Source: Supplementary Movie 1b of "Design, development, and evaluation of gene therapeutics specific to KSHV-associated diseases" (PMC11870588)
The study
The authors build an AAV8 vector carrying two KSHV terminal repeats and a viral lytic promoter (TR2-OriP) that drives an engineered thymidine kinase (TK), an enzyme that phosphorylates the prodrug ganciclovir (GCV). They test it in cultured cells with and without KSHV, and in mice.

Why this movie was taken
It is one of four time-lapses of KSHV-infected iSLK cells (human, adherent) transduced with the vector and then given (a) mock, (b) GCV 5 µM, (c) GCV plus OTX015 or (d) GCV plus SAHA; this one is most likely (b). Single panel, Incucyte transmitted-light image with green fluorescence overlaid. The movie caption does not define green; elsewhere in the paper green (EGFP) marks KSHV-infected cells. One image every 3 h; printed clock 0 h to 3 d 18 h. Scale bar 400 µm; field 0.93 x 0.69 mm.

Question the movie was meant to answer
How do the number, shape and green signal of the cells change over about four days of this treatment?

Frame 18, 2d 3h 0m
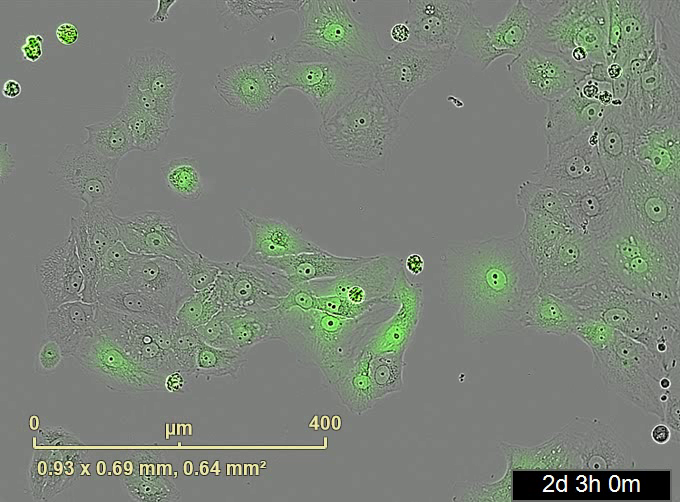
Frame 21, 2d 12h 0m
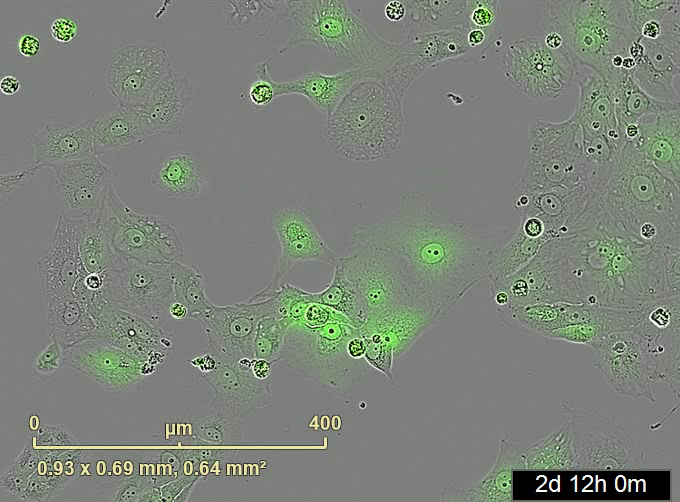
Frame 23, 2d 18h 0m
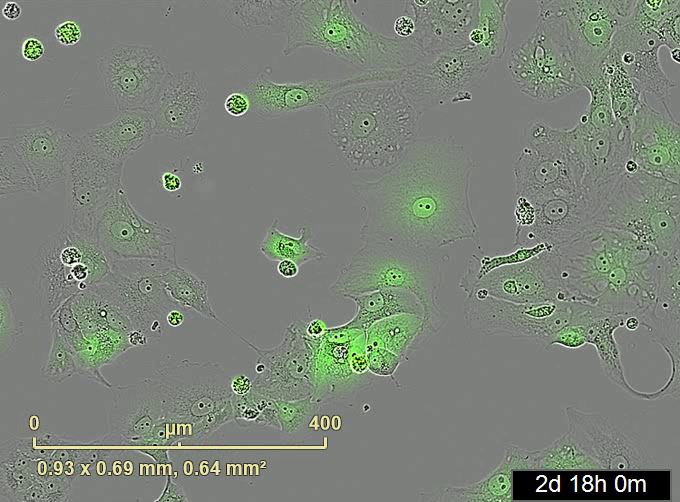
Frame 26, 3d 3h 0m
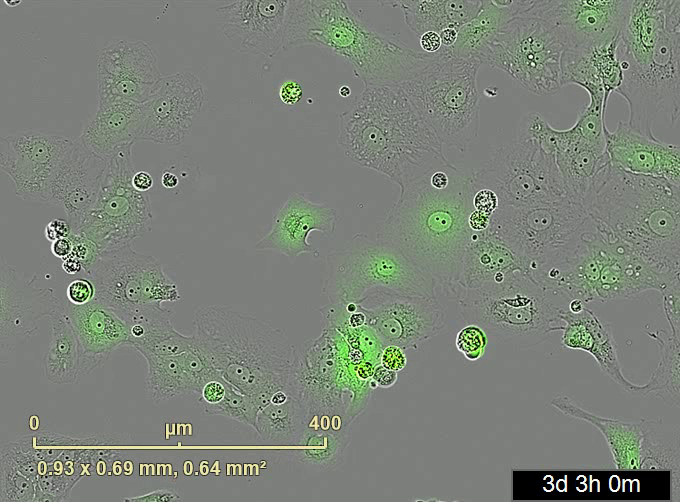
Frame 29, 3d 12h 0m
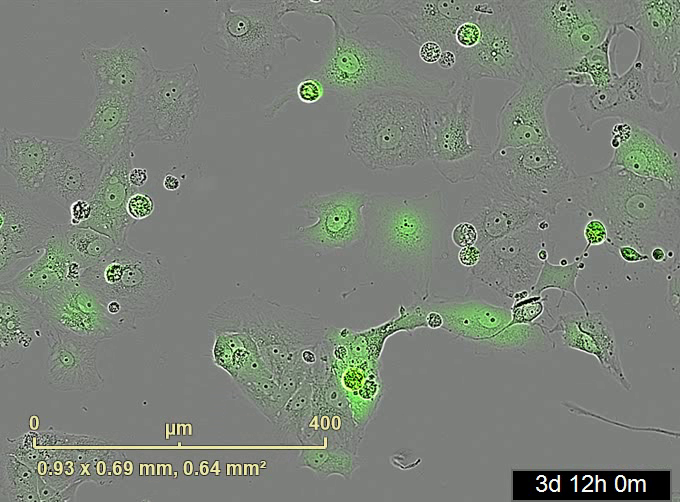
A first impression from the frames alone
Apparently engulfed corpse loses EGFP quickly while loose corpses keep theirs. Frames: a granular EGFP-positive ball sits on the island at 2d 3h. By 2d 6h-2d 9h it is flattened and greyer, and from about 2d 15h it is a pale crumpled body within a bright cell's outline. The loose dead pair at the upper left stays EGFP-bright for about 18 h. Known: EGFP is quenched at acidic pH and degraded in lysosomes. Inference: the corpse may be in an acidified phagosome, so EGFP loss would mark efferocytosis by an infected epithelial cell. This could carry viral DNA, vector or drug nucleotides into a survivor. The body at 2d 12h is brighter than just before, so overlap with host signal is a real concern.

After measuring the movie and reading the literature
Pale body inside a glowing cell; dimming uninformative
One pale, granular body probably sits inside a bright green virus-infected cell for about 15 hours, but 2 of 6 dead-looking cells touching no other cell also went dark within three hours, so its low green does not show that it was being digested.

The reader saw a green dead cell settle on an island, go grey, and remain as a crumpled body inside a bright cell, while two loose dead cells stayed green. The inference was digestion in an acid compartment. No pH, membrane or depth marker exists here, so that cause cannot be tested directly, and the available control came out against it.

That control is the loose corpses. Of six isolated, bright, dead-looking balls followed for at least four frames in the treated movies, four kept their green, including the reader's pair. Two did not. One in this movie, alone on bare plastic, fell from 90 to 20 in one three-hour interval. One in media-5, recognisable by its bleb, fell from 72 to 4. This meets the reader's own refuting condition: equally fast loss without a cell. Leakage through a ruptured membrane would explain it, but that is inference. Because most loose balls stay green, the control does not exclude quenching either; it makes the dimming uninformative.

The body itself is real, though it is a single case. From 2d15h to 3d6h a pale granular object with a dark rim sits among the perinuclear granules of a bright cell. Green adds to grey and clips in bright pixels, so I used unclipped pixels only. The body has a third to a half of the surrounding green in five of six frames; frame 25 is higher. Bright balls on the island read 1.2-1.95. Of 66 textured detections on bright green in the movie, only this body falls below 0.45, though one pale ball at the island edge reaches 0.58. The hole suggests displaced cytoplasm. That it lies inside is inference, about 60%: an indentation remains possible, as does a host-made vacuole, and media-5 contains clear green-excluding vacuoles. No convincing repeat appeared in the two other treated movies.

Its history is weak. Values from frame 18 to 22 are 99, 62, 66, 83 and 47, not a steady decline. The object moves 25-30 pixels between some frames and looks like a larger green oval in frame 21. Identity with the original ball is unproved.

The passages read, Figures 3, 5 and 6, and Supplementary Figure 2, which plots whole-well GFP, do not report engulfment or single-corpse green. Uptake of dead neighbours by ordinary tissue cells is established (PMC6695441), as is EGFP quenching in phagosomes when a stable second colour is used (PMC11024195). What is left as new is one probable example in this drug-treated, infected culture.

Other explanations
A. Acidified phagosome quenching EGFP (about 25%). For: body probably inside; eGFP quenching in efferosomes established (PMC11024195, opened); 4 of 6 loose balls stay green. Against: 2 of 6 dim as fast without any cell; no pH or second colour; trace not monotonic. B. Dim corpse on or indenting the cell from above (about 20%). For: many balls rest on this island; a pale edge ball reached 0.58. Against: deeper hole, 0.33. C. Vacuole, autophagic body or granule cluster formed in the host, never a corpse (about 15%). For: media-5 cells make clear green-excluding vacuoles (0.28-0.42); weak continuity frames 20-22. Against: granular content; a ball nearby in frames 18-20. D. Entosis of a live cell (about 5%): no live entry seen. E. Overlay or compression artefact (<5%): hole survives restriction to unclipped pixels. A concerns dimness; B-E concern what the body is.

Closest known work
Nearest, opened: PMC6695441: all 21 normal tissue cell lines tested, including renal and virus-transformed, internalised dead homotypic cells; same phenomenon, uninfected and with necrotic bait. PMC11024195 (opened): eGFP (pKa about 6) in apoptotic bait quenches in acidic phagosomes; same readout, but with stable mCherry and bafilomycin/chloroquine controls absent here. PMC7822940 (opened): vacuolar pH falls with inner-cell death in cell-in-cell structures, measured with keima. Abstracts only: PMC11390485, PMC10356898, PMC5624876 (epithelial/RPE efferocytosis, entosis), PMC3701623 (HSV-tk/GCV gap-junction bystander), PMC12282190 (apoptotic-body spread of another virus). Left as new: only the setting, one probable case in TK/GCV-treated KSHV-infected iSLK cells; no hit described that.

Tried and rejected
Clipping/compression as cause of the dark body. Global bleaching or display change (mean green 8.92->8.12, frames 18-31). Left-edge cell as parent of the dim loose corpse (still there in frame 16). Media-4 f30-31 drop (link error). Media-4 f1-6 ball as a loose corpse (it respreads). Corpse-survival curve: the automatic step counts of a check (4, 6, 8) include that live cell and the link error, and the detector missed much, so no rate is claimed.

